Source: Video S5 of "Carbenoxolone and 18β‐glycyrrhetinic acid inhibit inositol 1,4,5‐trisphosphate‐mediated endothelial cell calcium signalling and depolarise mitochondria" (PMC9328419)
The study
The authors use intact mesenteric resistance arteries from male rats, cut open and pinned flat to expose the endothelium, and test what two drugs widely used as gap junction blockers, carbenoxolone (CBX) and 18β-glycyrrhetinic acid, do to calcium signalling and mitochondria.

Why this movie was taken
It is part of the test of CBX on mitochondrial membrane potential. The preparation is stained with TMRE (grey; 150 nM in the caption, 120 nM in the methods), a dye that accumulates in mitochondria according to their membrane potential, and also depends on the plasma membrane potential. Upper panel: physiological saline (PSS) only. Lower panel: PSS, then PSS + CBX (100 µM) after a baseline of about 30 s, under constant flow at 1.5 ml/min; the printed label reads "PSS" at the start and "PSS + CBX" at the end. Widefield fluorescence, 2 images per second; the printed clock runs from 0 to 149.5 s, although the caption mentions 1.5 min of imaging. Scale bar 25 µm.

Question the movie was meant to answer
Does the TMRE signal change when CBX is added, compared with PSS alone, and if so how and when?

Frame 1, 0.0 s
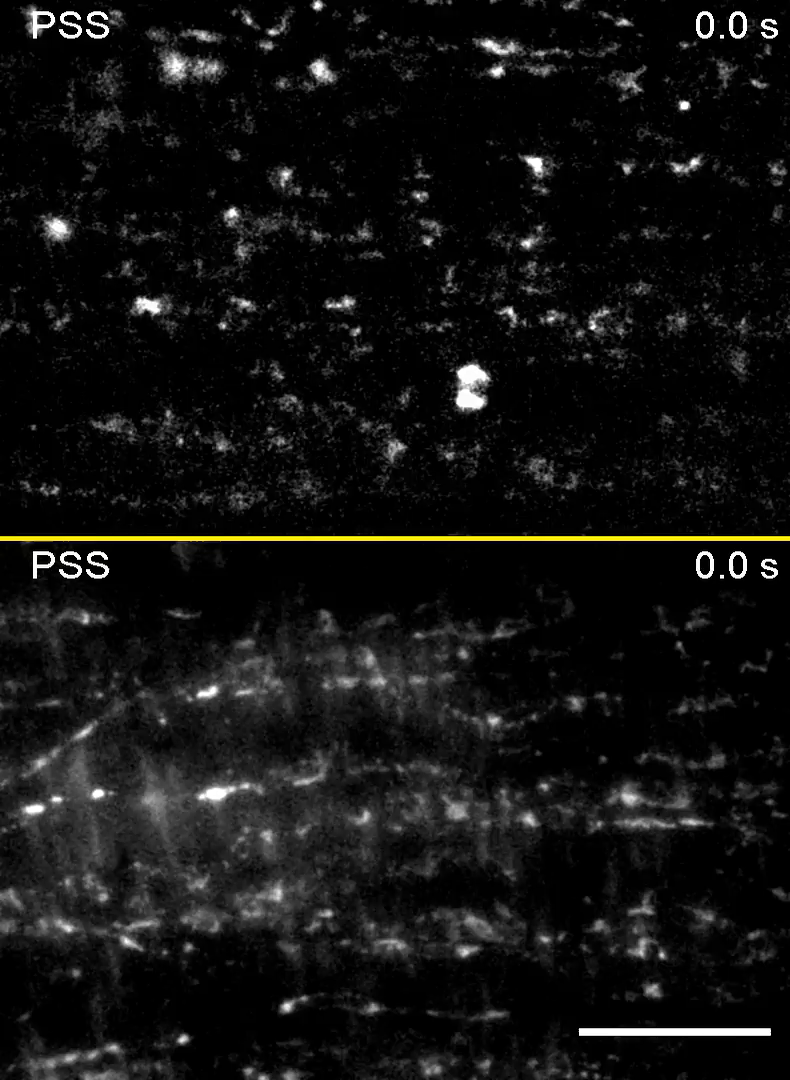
The endothelium of an opened mesenteric artery is a single sheet of flat, elongated cells coupled by gap junctions, and the mitochondria within them are what TMRE shows here. The respiratory chain pumps protons out of the matrix, leaving its interior strongly negative, and this potential powers ATP synthesis and mitochondrial Ca2+ uptake. TMRE, a permeant cation, concentrates first in the cytosol, driven by the plasma membrane potential, and then much further in the matrix.

At baseline, mitochondria in both preparations hold dye, so at least these are polarised. In the preparation that will receive CBX they form rods, short threads and clusters, many lying along one axis, presumably the long axis of the cells and the vessel. The hazy streaks crossing that axis are probably out-of-focus smooth muscle beneath. The PSS-only field shows sparser, more punctate signal, but differences in loading, focus or display could explain that, so each field is best compared with itself.

The test is whether CBX, used to close gap junctions, also collapses this potential. Depolarised mitochondria should release TMRE and their contrast with the cytosol should fall. Plasma membrane depolarisation could also lower the signal, while bleaching or dye loss should appear in PSS too.

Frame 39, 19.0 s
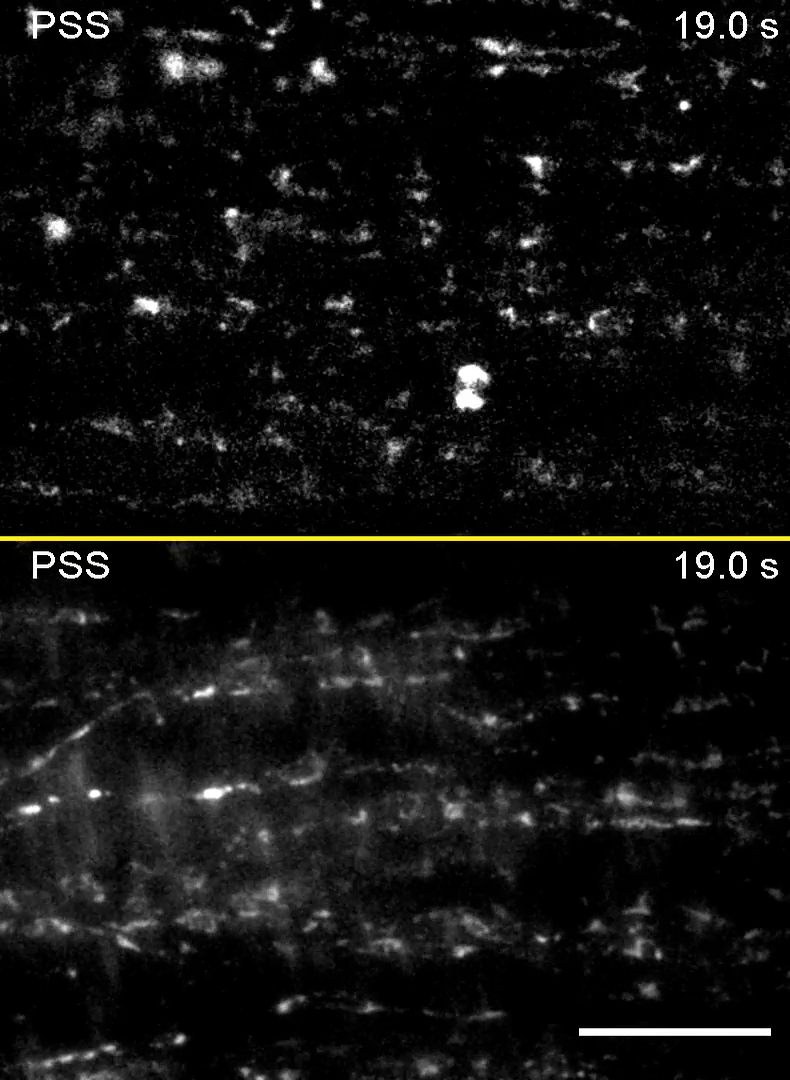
Both endothelia are still in plain PSS, and their mitochondria hold their potential: respiratory proton pumping keeps pace with the protons flowing back through ATP synthase and leaks, so TMRE stays trapped in the matrix. The same rods, threads and clusters persist at 19 s, with no sign of fragmentation, travel along the cell or abrupt loss of dye from any one mitochondrion.

The two baselines drift differently. The preparation awaiting CBX dims by nearly a fifth within the first 5 s, haze and mitochondria together, while the tissue slides by about a quarter of a micrometre; after about 10 s it is steady or creeping up. A brief settling of tissue or focus fits this better than bleaching or dye washout, which should have continued. The PSS-only tissue brightens slightly throughout, probably as TMRE goes on loading; in similar arteries control TMRE rose about 5% in 5 min, though not significantly different from oligomycin (PMC6341391). A CBX effect must therefore exceed a small upward drift, ideally as a change of slope after delivery.

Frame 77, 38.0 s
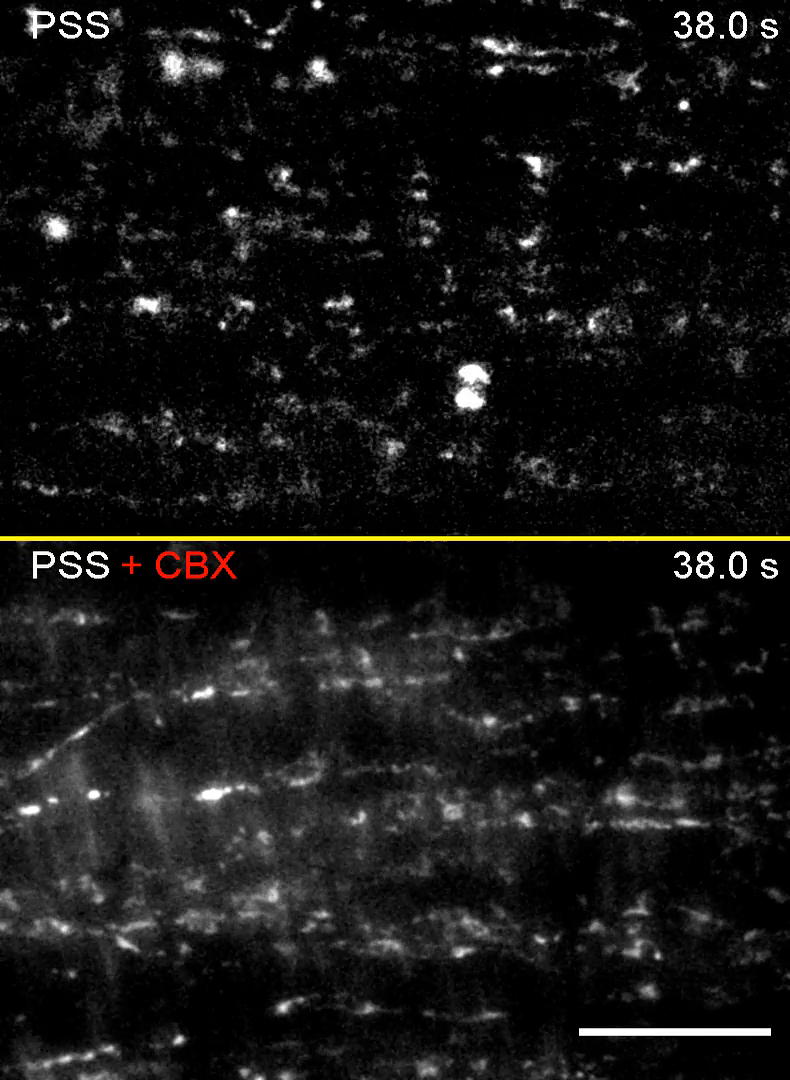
CBX is now labelled as arriving, at 30 s, and the endothelial mitochondria still hold TMRE. The same rods, threads and clusters stay sharp and in place, so the potential has not collapsed in these first seconds, though the drug may still be building up over the cells at this flow rate.

Diffuse signal in the treated preparation turns upward. It was already creeping up from about 20 s, before the label, and steepens at about 30 to 32 s, so that by 35 to 40 s it climbs roughly six times faster than at 10 to 20 s. Mitochondria also gain a little contrast, about 10% here and 3% in PSS-only tissue, which keeps brightening slowly. CBX therefore seems to add a steeper rise to a drift already present. Haze between mitochondria could be TMRE starting to leak from the matrix, and dye packed densely enough to self-quench would brighten as it escapes. A more negative plasma membrane, fluorescence of the incoming solution or a small focus shift could look similar. Mitochondrial contrast falling while haze persists would favour release.

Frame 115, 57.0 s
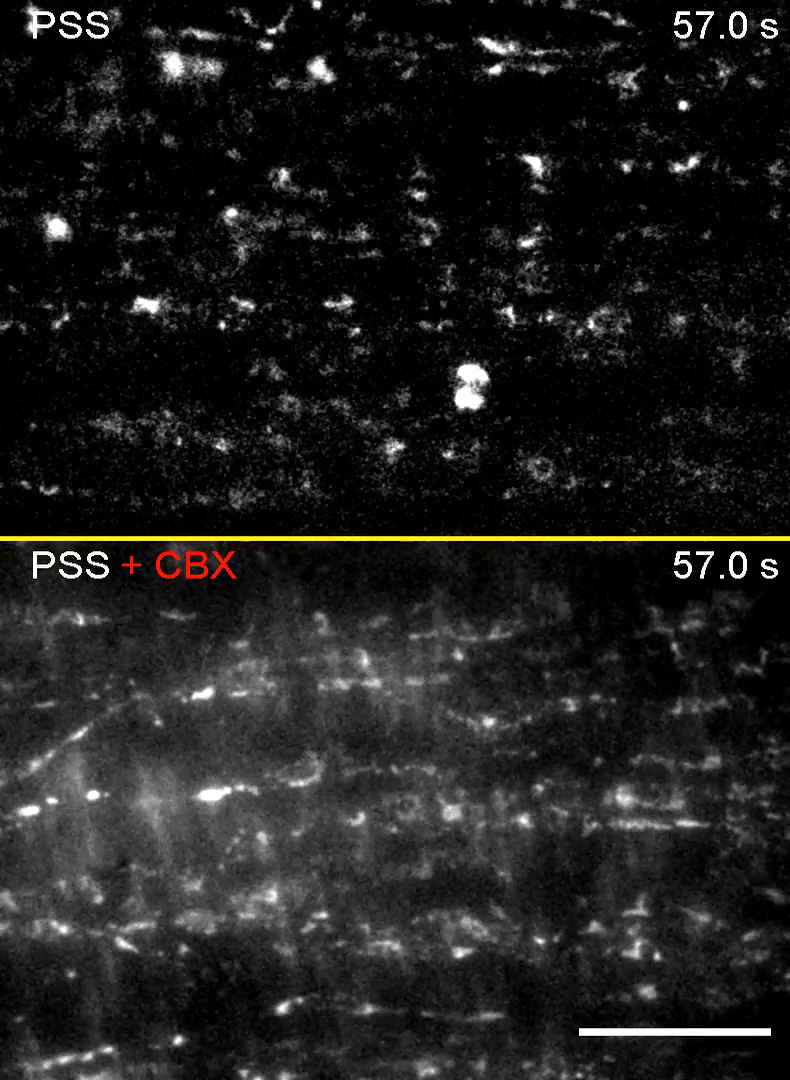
CBX-treated tissue is gaining diffuse signal while its mitochondria stay polarised enough to hold their dye. The haze climbs steadily from 38 to 57 s and fills the gaps between mitochondria. Against that brighter background the mitochondria look less striking, yet the light they add above their surroundings has not fallen: it rises about 5%, much as in PSS-only tissue, which also brightens slowly. The very brightest rods are at the limit of the display and cannot report a small change.

The haze therefore precedes any measurable mitochondrial loss. In cultured neurons, an uncoupler dimmed mitochondria while cytosolic TMRM rose (PMC3587568); here only the second half of that pattern is present. Partial depolarisation could still be releasing quenched dye that brightens as it leaves, and widefield also collects light from smooth muscle below. However, the increase is nearly even across the field, only slightly larger where haze was already strong, so fluorescence of the CBX solution or dye in the bath is a serious alternative. A more negative plasma membrane should raise mitochondrial signal beyond the PSS drift, which is not obvious.

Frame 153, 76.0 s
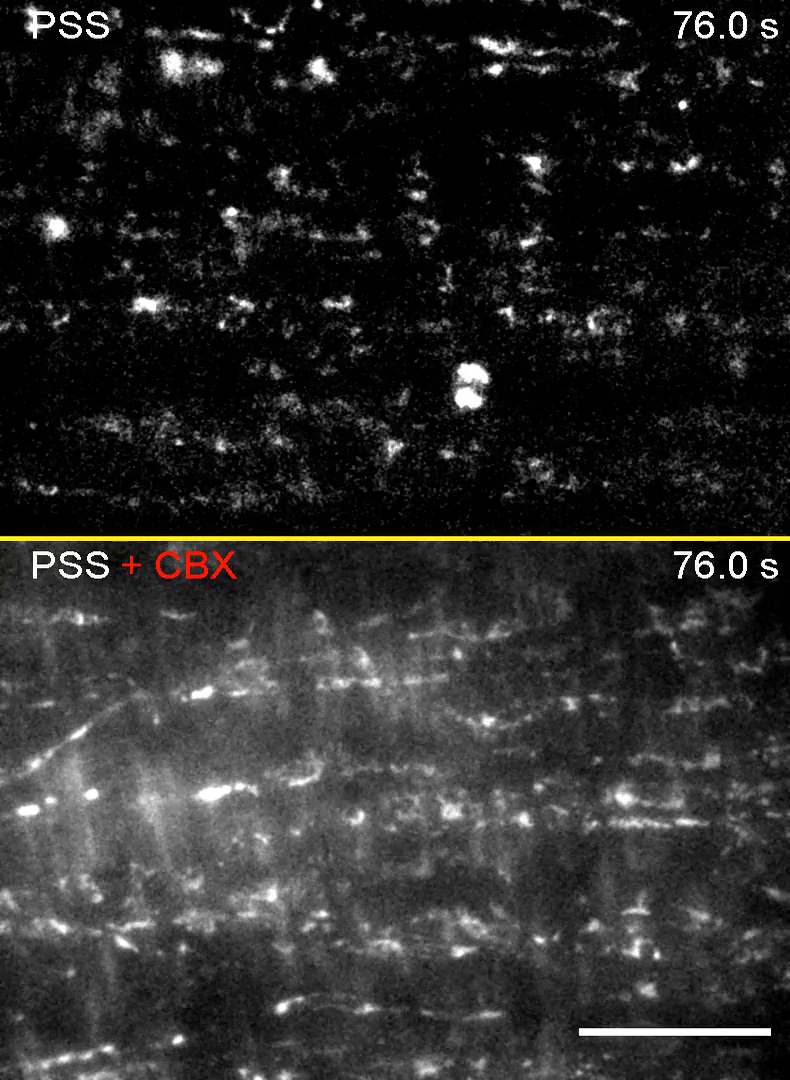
The endothelial mitochondria still hold most of their TMRE as the haze in the CBX-treated tissue keeps building. From 57 to 76 s the diffuse signal rises steadily, without a jump, while the typical mitochondrion gains about 5% above its surroundings, close to the slow gain in PSS-only tissue. Only a few, mainly small puncta, fade: about 1 in 15 loses more than a fifth of its contrast. These may be the first to depolarise, with proton pumping too weak to offset the drug, but the population as a whole has not moved.

The haze is still added almost evenly over the field. The crossing streaks look brighter, but they rise with their surroundings and do not gain contrast, so they give no separate sign that smooth muscle is responding. An even increase without mitochondrial loss would suit faintly fluorescent drug solution or dye outside the focal plane; early leakage of quenched TMRE remains possible. The slow brightening in PSS is far too small to account for it, so bleaching or illumination alone is an unlikely cause. No mitochondrial swelling or fragmentation is evident.

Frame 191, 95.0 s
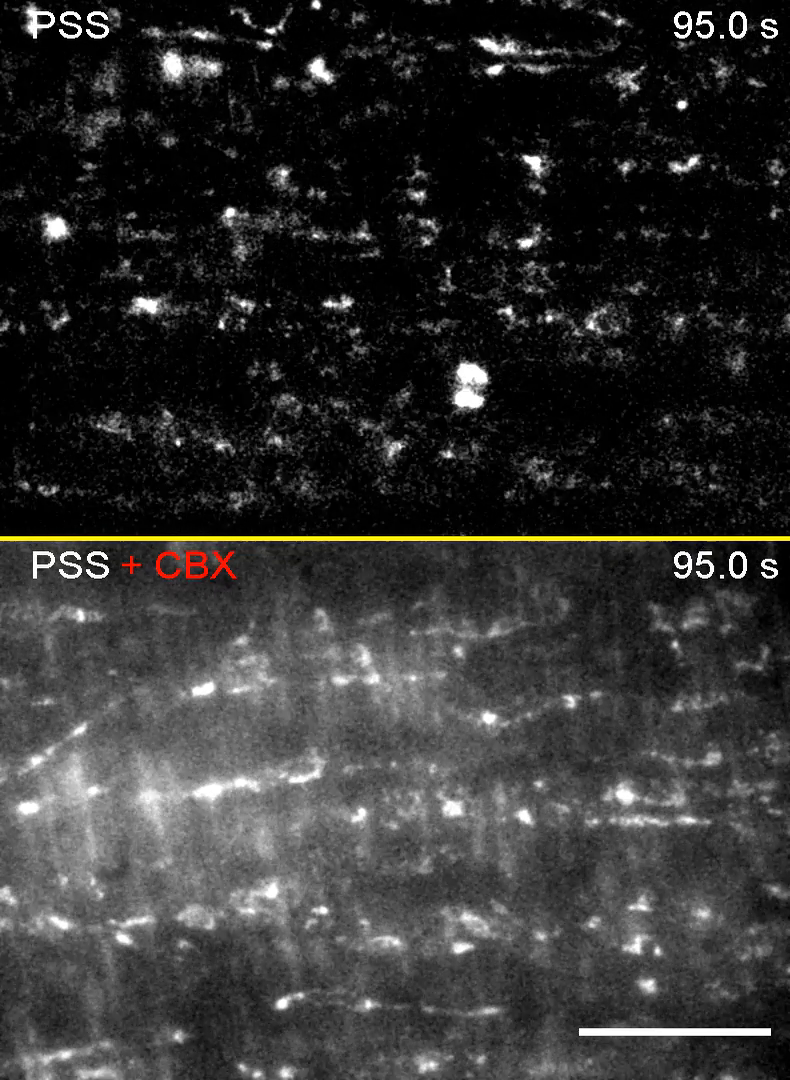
Individual mitochondria in the CBX-treated endothelium now lose TMRE, rather than only being masked by haze. Between 76 and 95 s about a third of them lose more than a fifth of their contrast, against almost none in PSS-only tissue. A small punctum between two brighter ones is gone by 85 s, the far end of an oblique thread fades into the background, and a bright punctum near the most strongly lit streaks dims progressively. Brighter surroundings alone would not do this, so it supports dye leaving the matrix as the potential falls, although a local focus change could contribute.

The loss is uneven. Other mitochondria hold their signal, and the link between the large rod and its curved neighbour stands out more, so the population has not collapsed together. Several remaining mitochondria look shorter and blunter; fading of their thin parts could explain this as well as rounding, so swelling or fission is not established.

The haze meanwhile rises about a third more slowly than before, just when released dye should be adding to it. Most of the haze therefore probably does not come from these mitochondria. The crossing streaks still gain no contrast.

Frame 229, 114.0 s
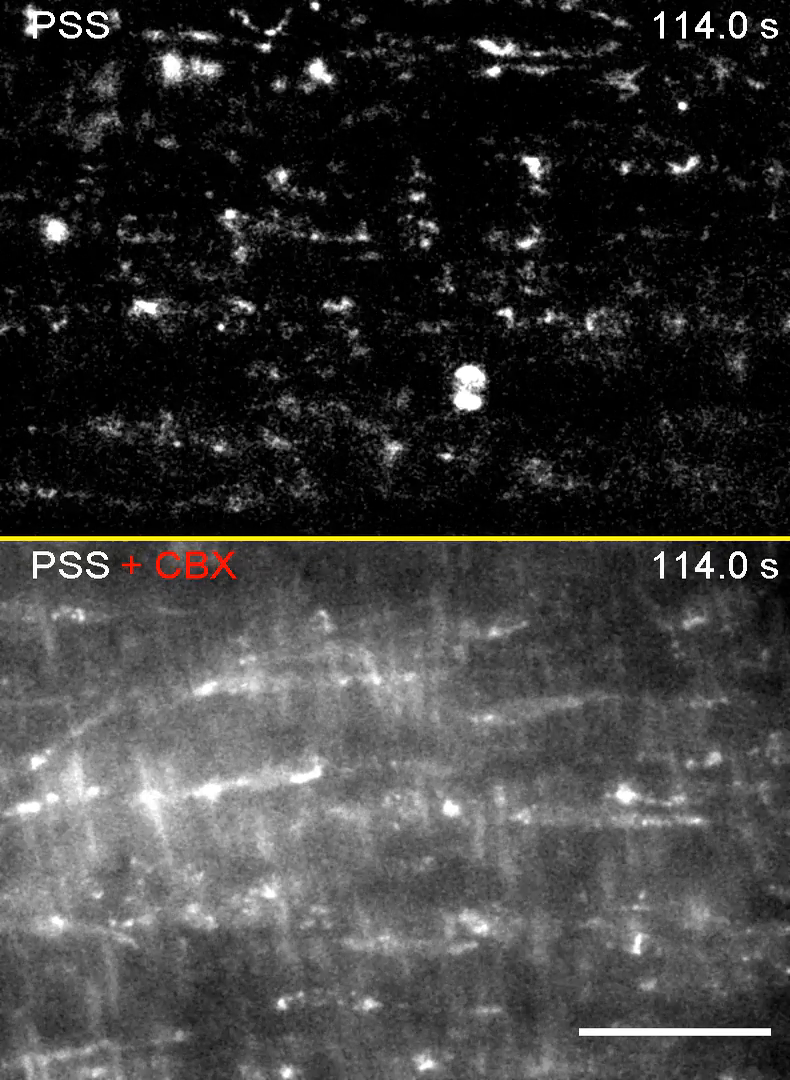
Loss of TMRE now spreads through most of the CBX-treated endothelium, as expected if the potential falls in one group of mitochondria after another. Between 95 and 114 s nearly two-thirds of the mitochondria lose more than a fifth of their contrast; about half of all eventual losses have happened by about 103 s. Near neighbours fade closer together in time than chance would give, typically 9 s apart rather than 13 s, which suggests that each cell, or part of a cell, sets the timing. Thin links may simply have lost visible dye, so broken threads need not mean fission.

Two bright puncta and the threads between them give way to a soft, lens-shaped glow about 15 by 3 µm, along the endothelial axis. The mitochondria had lined its edges and ends, so this is probably the thick nuclear region of one cell filling with released dye. Mitochondria crowd around the nucleus in these cells (PMC6341391), and TMRM enters nuclei in neurons (PMC3587568). The band between the large rod and its curved neighbour may be another.

Some puncta remain bright, so depolarisation is incomplete. PSS-only mitochondria show no such loss, and local defocus could soften only some structures.

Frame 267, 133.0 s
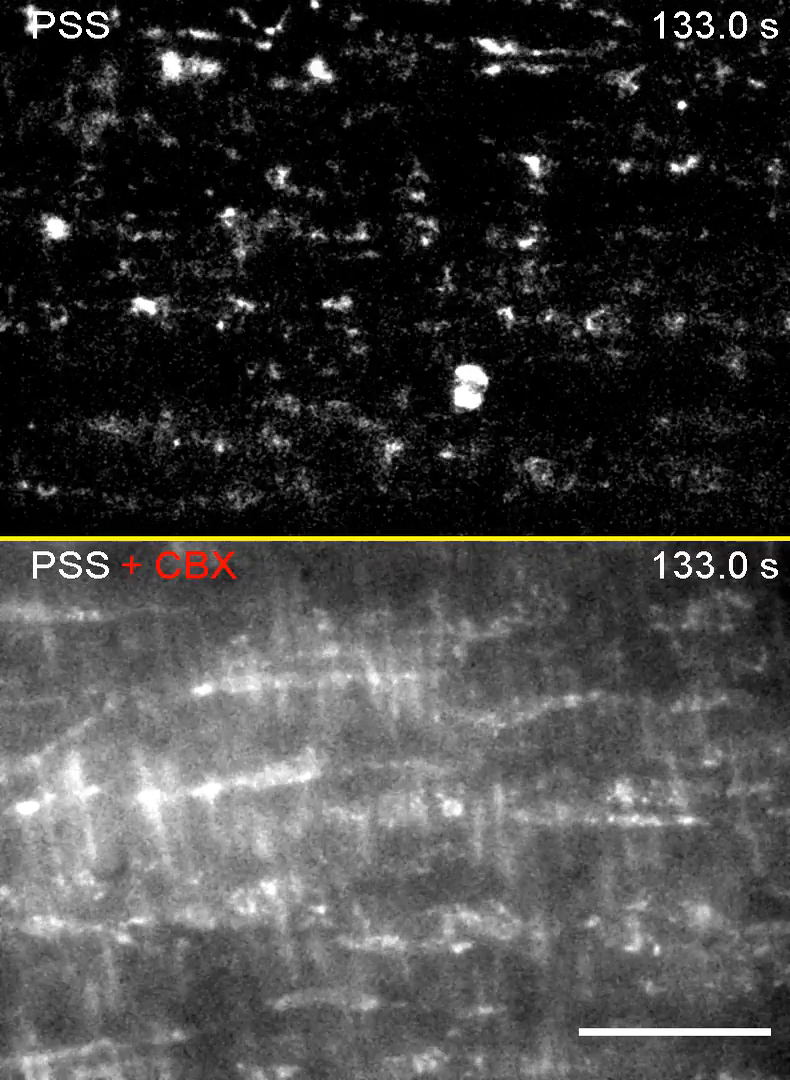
The wave of loss has passed, and the mitochondria of the CBX-treated endothelium now turn over between dim and bright instead of fading together. From 114 to 133 s about a third lose more than a fifth of their contrast, but about as many gain that much, leaving the typical value unchanged at a little over half of baseline. Among the losses, the punctum ending the oblique thread fades, two puncta and their threads give way to another lens-shaped glow, and the curved neighbour of the large rod broadens into a band by 130 s.

Among the gains, a row of small spots lights up along the first lens-shaped glow from about 118 s, and a punctum that had given way to a thin strand at about 114 to 126 s is bright again by 130 s. Some mitochondria may therefore be regaining potential and taking dye back up, since the surrounding cytosol now holds more of it. Small local movements in depth could also do this, but gains and losses occurring side by side do not fit a single focus shift. PSS-only mitochondria show only their slow brightening, with no losses of this size.

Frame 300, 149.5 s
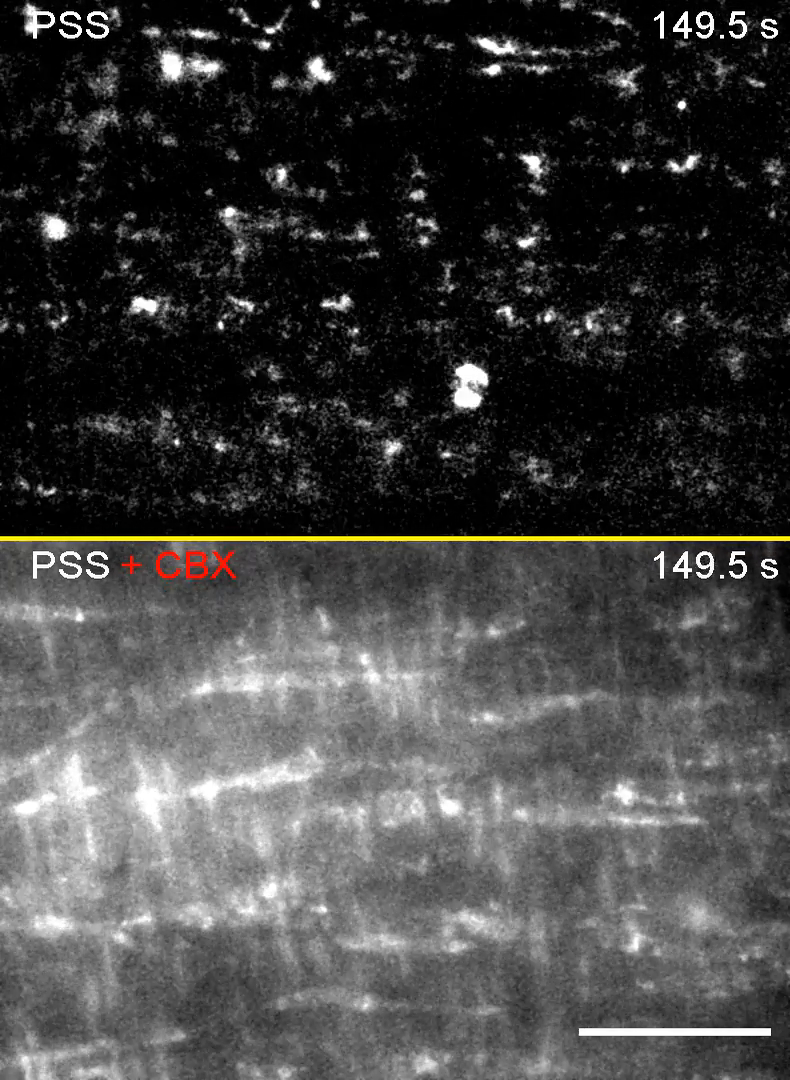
Two minutes into CBX, the endothelial mitochondria have settled into a partly depolarised state rather than a complete collapse. From 133 to 149.5 s about a quarter lose contrast and a quarter gain it, with almost no net change. A straight thread dims and then recovers, several puncta brighten again, and the lens-shaped glows persist. This mixture fits individual mitochondria losing and regaining potential, though small local shifts in depth cannot be excluded; changes in separate mitochondria are uncorrelated, which argues against one field-wide shift. Diffuse signal peaks at about 143 s and then levels off, as dye release, uptake and escape or the drug level in the bath come into balance.

Overall, CBX alters TMRE in two stages: haze steepens at about 30 s, and mitochondrial contrast peaks near 80 s, falls mainly between 85 and 115 s, and stays at about 60% of baseline. PSS-only mitochondria instead gain about 25%. This fits partial depolarisation; in isolated rat liver mitochondria CBX lowers the potential and promotes permeability transition pore opening (PMC8549702). Weaker ATP synthesis and mitochondrial Ca2+ uptake would confound CBX as a gap junction tool. Recovery after washout and the contribution of plasma membrane potential remain untested here.

